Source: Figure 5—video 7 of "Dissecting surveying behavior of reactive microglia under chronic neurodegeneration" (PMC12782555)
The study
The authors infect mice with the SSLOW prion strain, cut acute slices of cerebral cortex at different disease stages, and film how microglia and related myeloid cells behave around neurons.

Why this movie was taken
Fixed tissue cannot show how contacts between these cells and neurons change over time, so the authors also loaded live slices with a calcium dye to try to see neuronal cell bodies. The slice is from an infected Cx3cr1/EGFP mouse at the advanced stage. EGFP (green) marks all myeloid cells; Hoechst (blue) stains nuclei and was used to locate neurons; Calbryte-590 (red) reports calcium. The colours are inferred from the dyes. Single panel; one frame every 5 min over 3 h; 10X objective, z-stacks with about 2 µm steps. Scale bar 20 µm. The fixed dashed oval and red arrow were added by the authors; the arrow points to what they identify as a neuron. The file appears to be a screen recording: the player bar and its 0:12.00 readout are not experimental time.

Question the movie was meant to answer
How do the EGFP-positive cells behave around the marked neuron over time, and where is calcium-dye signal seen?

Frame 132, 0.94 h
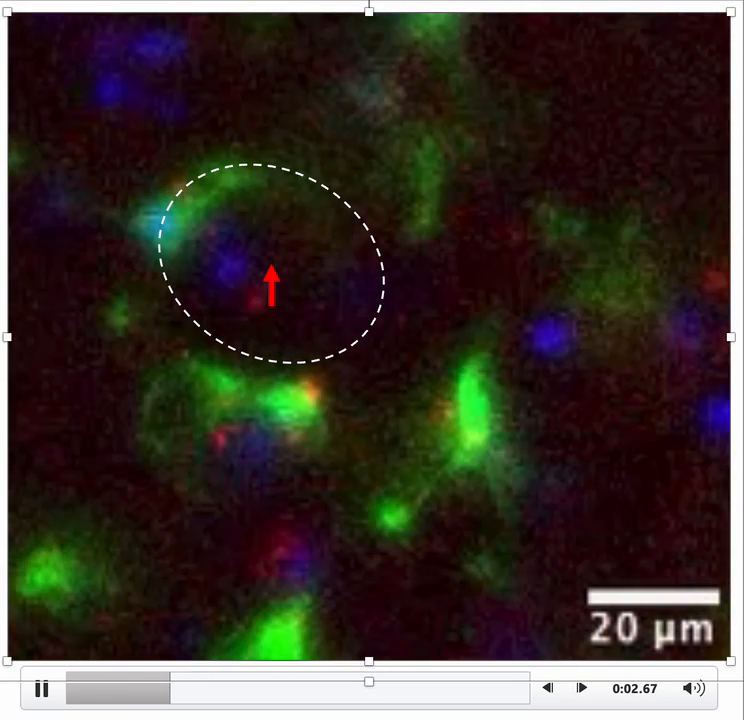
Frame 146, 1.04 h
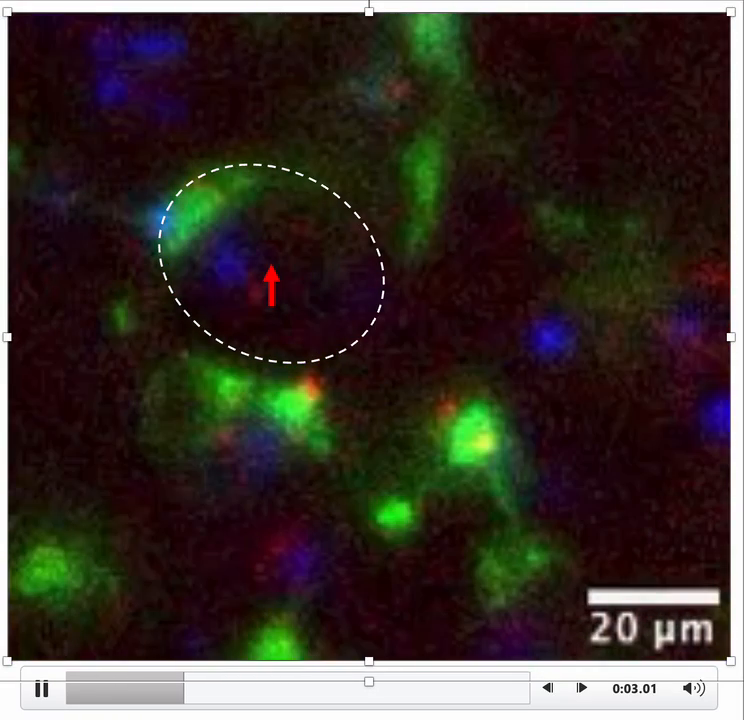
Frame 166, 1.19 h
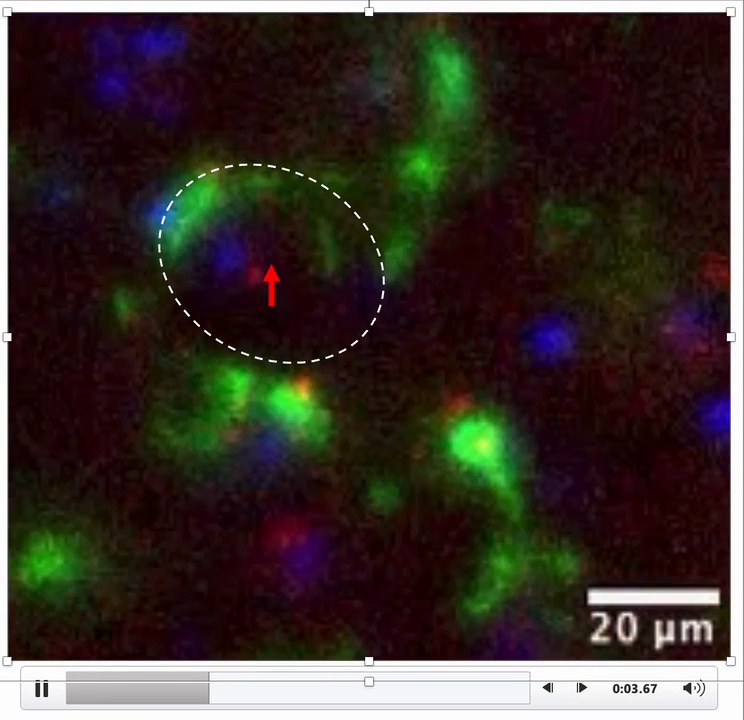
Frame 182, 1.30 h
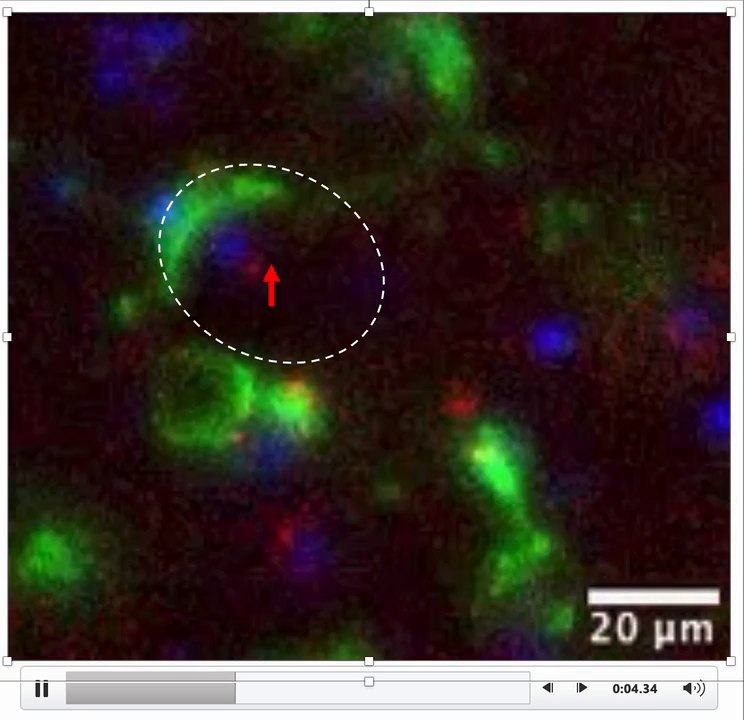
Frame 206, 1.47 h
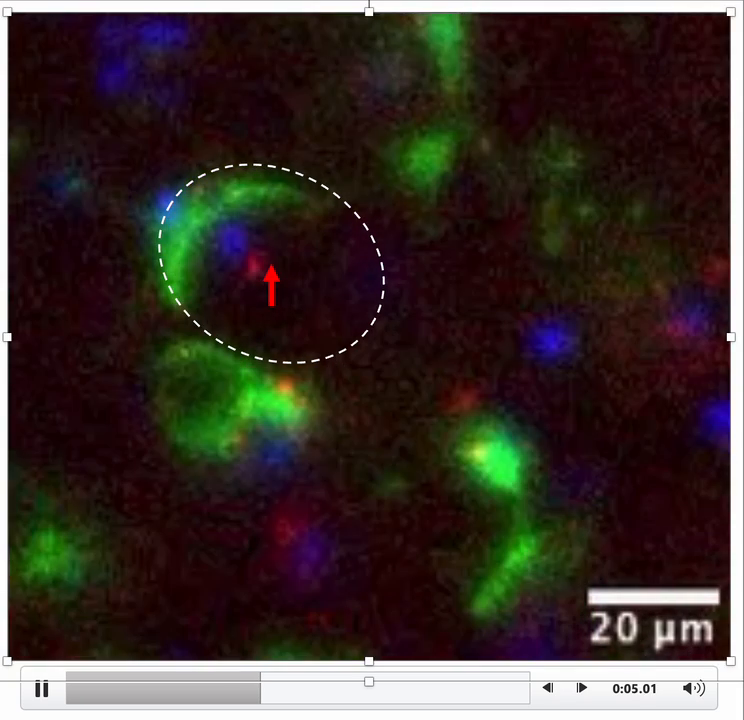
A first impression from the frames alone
Both enclosures surround label-free spaces, which might be something other than intact cell bodies. Frames: from about 1.30 h the lower ring surrounds a 10-15 µm space without Hoechst or Calbryte, opening and closing around much the same place. The larger late space also lacks a visible nucleus, and nuclei lie at the rims. Established knowledge: prion disease produces spongiform vacuoles, and vessel cross-sections can look like dark lumens with nuclei at the edge. Inference: the targets could be neurons whose nuclei lie out of focus, but vacuoles, swollen neurites, vessels or anucleate remnants would also fit. Repeated rebuilding at one place favours a real object over an empty cup.

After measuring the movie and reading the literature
Immune cells wrap spaces lacking visible nuclei
In one prion-infected brain slice, one immune cell forms a ring around a nerve-cell-sized space where no nucleus shows, but the dyes used cannot say whether that space is a nerve cell, a hole or something else.

The tests that would decide this, a neuron or vessel marker, z-planes, or fixation of the same site, could not be run. What the wrapped objects are remains untested.

Seen: one of the two enclosures is empty of both dyes. The lower myeloid cell holds a ring of 5.4-7.7 um radius over 17 time points (75-155 min), and in 0 of 17 does its core look like a nucleus, although nuclei are readily detected elsewhere in the same movie. The core does carry some green. The ring then opens and persists as a cup.

The other enclosure, the marked one, is not empty. A nucleus about 5-6 um wide is followed in the oval through the whole film, and is overlapped by the green crescent only after about 80 min. A calcium-dye spot sits beside it in 28 of 37 time points, agreeing with the authors' caption. Only a lower-right sector is dark. Whose nucleus this is cannot be settled.

Does no dye mean no cell? Not safely. EGFP bodies must contain nuclei, yet in the uninfected movie only 1-3 of 16-19 showed Hoechst in the first part, and 17 of 22 at the end. In the main movie 46 of 68 green peaks lacked clear blue, though fewer than half did at 30, 90 and 120 min. The authors report weak Calbryte in infected neurons, and wrapped NeuN bodies of similar size often show little DAPI in Figure 5d,e.

Several results point the other way. Both rings measured in Hoechst-only movies hold a bright nucleus. Calbryte slices had longer Hoechst exposure than the control, 45 against 10 min, so the control's miss rate may not apply. Figure 5d,e are renderings that may hide DAPI, and some NeuN bodies there do show it. Counting all enclosures measured, 2 of 5 have dark cores, the second in fig 7-video 4.

I put an under-labelled neuron at about 60% for the lower ring, a vacuole or swelling at 14%, an empty cup at 14%, and a remnant or vessel at 12% together. Vacuolation occurs in this model, but no measurement favours it here.

The nearest paper opened, PMC11601909, already shows prion-disease microglia partly encircling neurons in fixed tissue. What is left is one ring with an unidentified target and a caution, limited to this kind of movie: ring shape alone does not tell what is being wrapped.

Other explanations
For the lower ring; the probabilities are judgements. 
1. Spongiform vacuole or vacuolated swelling, 14%. For: SSLOW-infected cortex develops vacuolation (PMC11601909); no label in 0 of 17 time points; red slightly below background. Against: nothing specific; a dye-poor neuron predicts the same, and green signal, compression or background subtraction can lower red. No test run could separate these. 
2. Empty cup, or a vacuole inside the myeloid cell, 14%. For: core G is 3-5 times field median, so EGFP lies above, below or blurs in; nothing inside is stained. Against: centre and size hold for 17 time points while the cell body goes from the right of the space to below it. 
3. Anucleate or dying-cell remnant, 8%. For: a compact nucleus (about 6 um) lies just outside the ring. Against: no bright fragment inside, no shrinkage over 80 min. 
4. Vessel cross-section, 4%. For: dark lumen, nuclei near. Against: the wall is built by one cell that opens it; no elongated wall nuclei or tube seen. 
Imaging effect that could act in any of these: 10X, 10 planes over 20 um, background removed by software, so blurred nuclei may be erased.

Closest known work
Nearest opened besides the source: PMC11601909 (JCI 2024, passages). Same: in prion mice IBA1 cells partly encircle NeuN-positive neurons, fully encircling under 1%; the same regions vacuolate. Differs: fixed tissue with a neuron marker; the passages read do not test wrapping of vacuoles. 
PMC12782555 (source, opened): same live wrapping, including rings around nuclei. 
What is left as new: one live ring whose core shows neither dye for 17 time points, noted but not identified. 
Title and abstract only: PMC8518562 (origin of prion vacuoles) and PMC13365027 (mobile microglia in aged slices). Two searches for microglia around vacuoles gave no such report in the titles and abstract openings shown.

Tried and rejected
First ring search sat on its lower bound; widened; it finds no closed ring at 30-65 and 160-165 min. First calcium-spot tracks locked on to other cells and the authors' arrow; redone with arrow and oval masked, with 7 failed picks (0, 5, 95, 100, 105, 150, 165 min). The nucleus-to-spot offset as proof of one cell was dropped: local drift and the mask edge can explain much of it. Low red as proof of a dye-free lumen was dropped. My earlier statement that most EGFP bodies in the main movie lack blue was narrowed to the counts given (46 of 68 peaks, but a minority at 30, 90 and 120 min). The claim that wrapped NeuN bodies usually lack bright DAPI was narrowed to 'many', uncounted. Three movies already on disk (fig 5-video 6, fig 7-videos 1 and 2) were glanced at, not counted; fig 7-video 2's circle has blue in it.

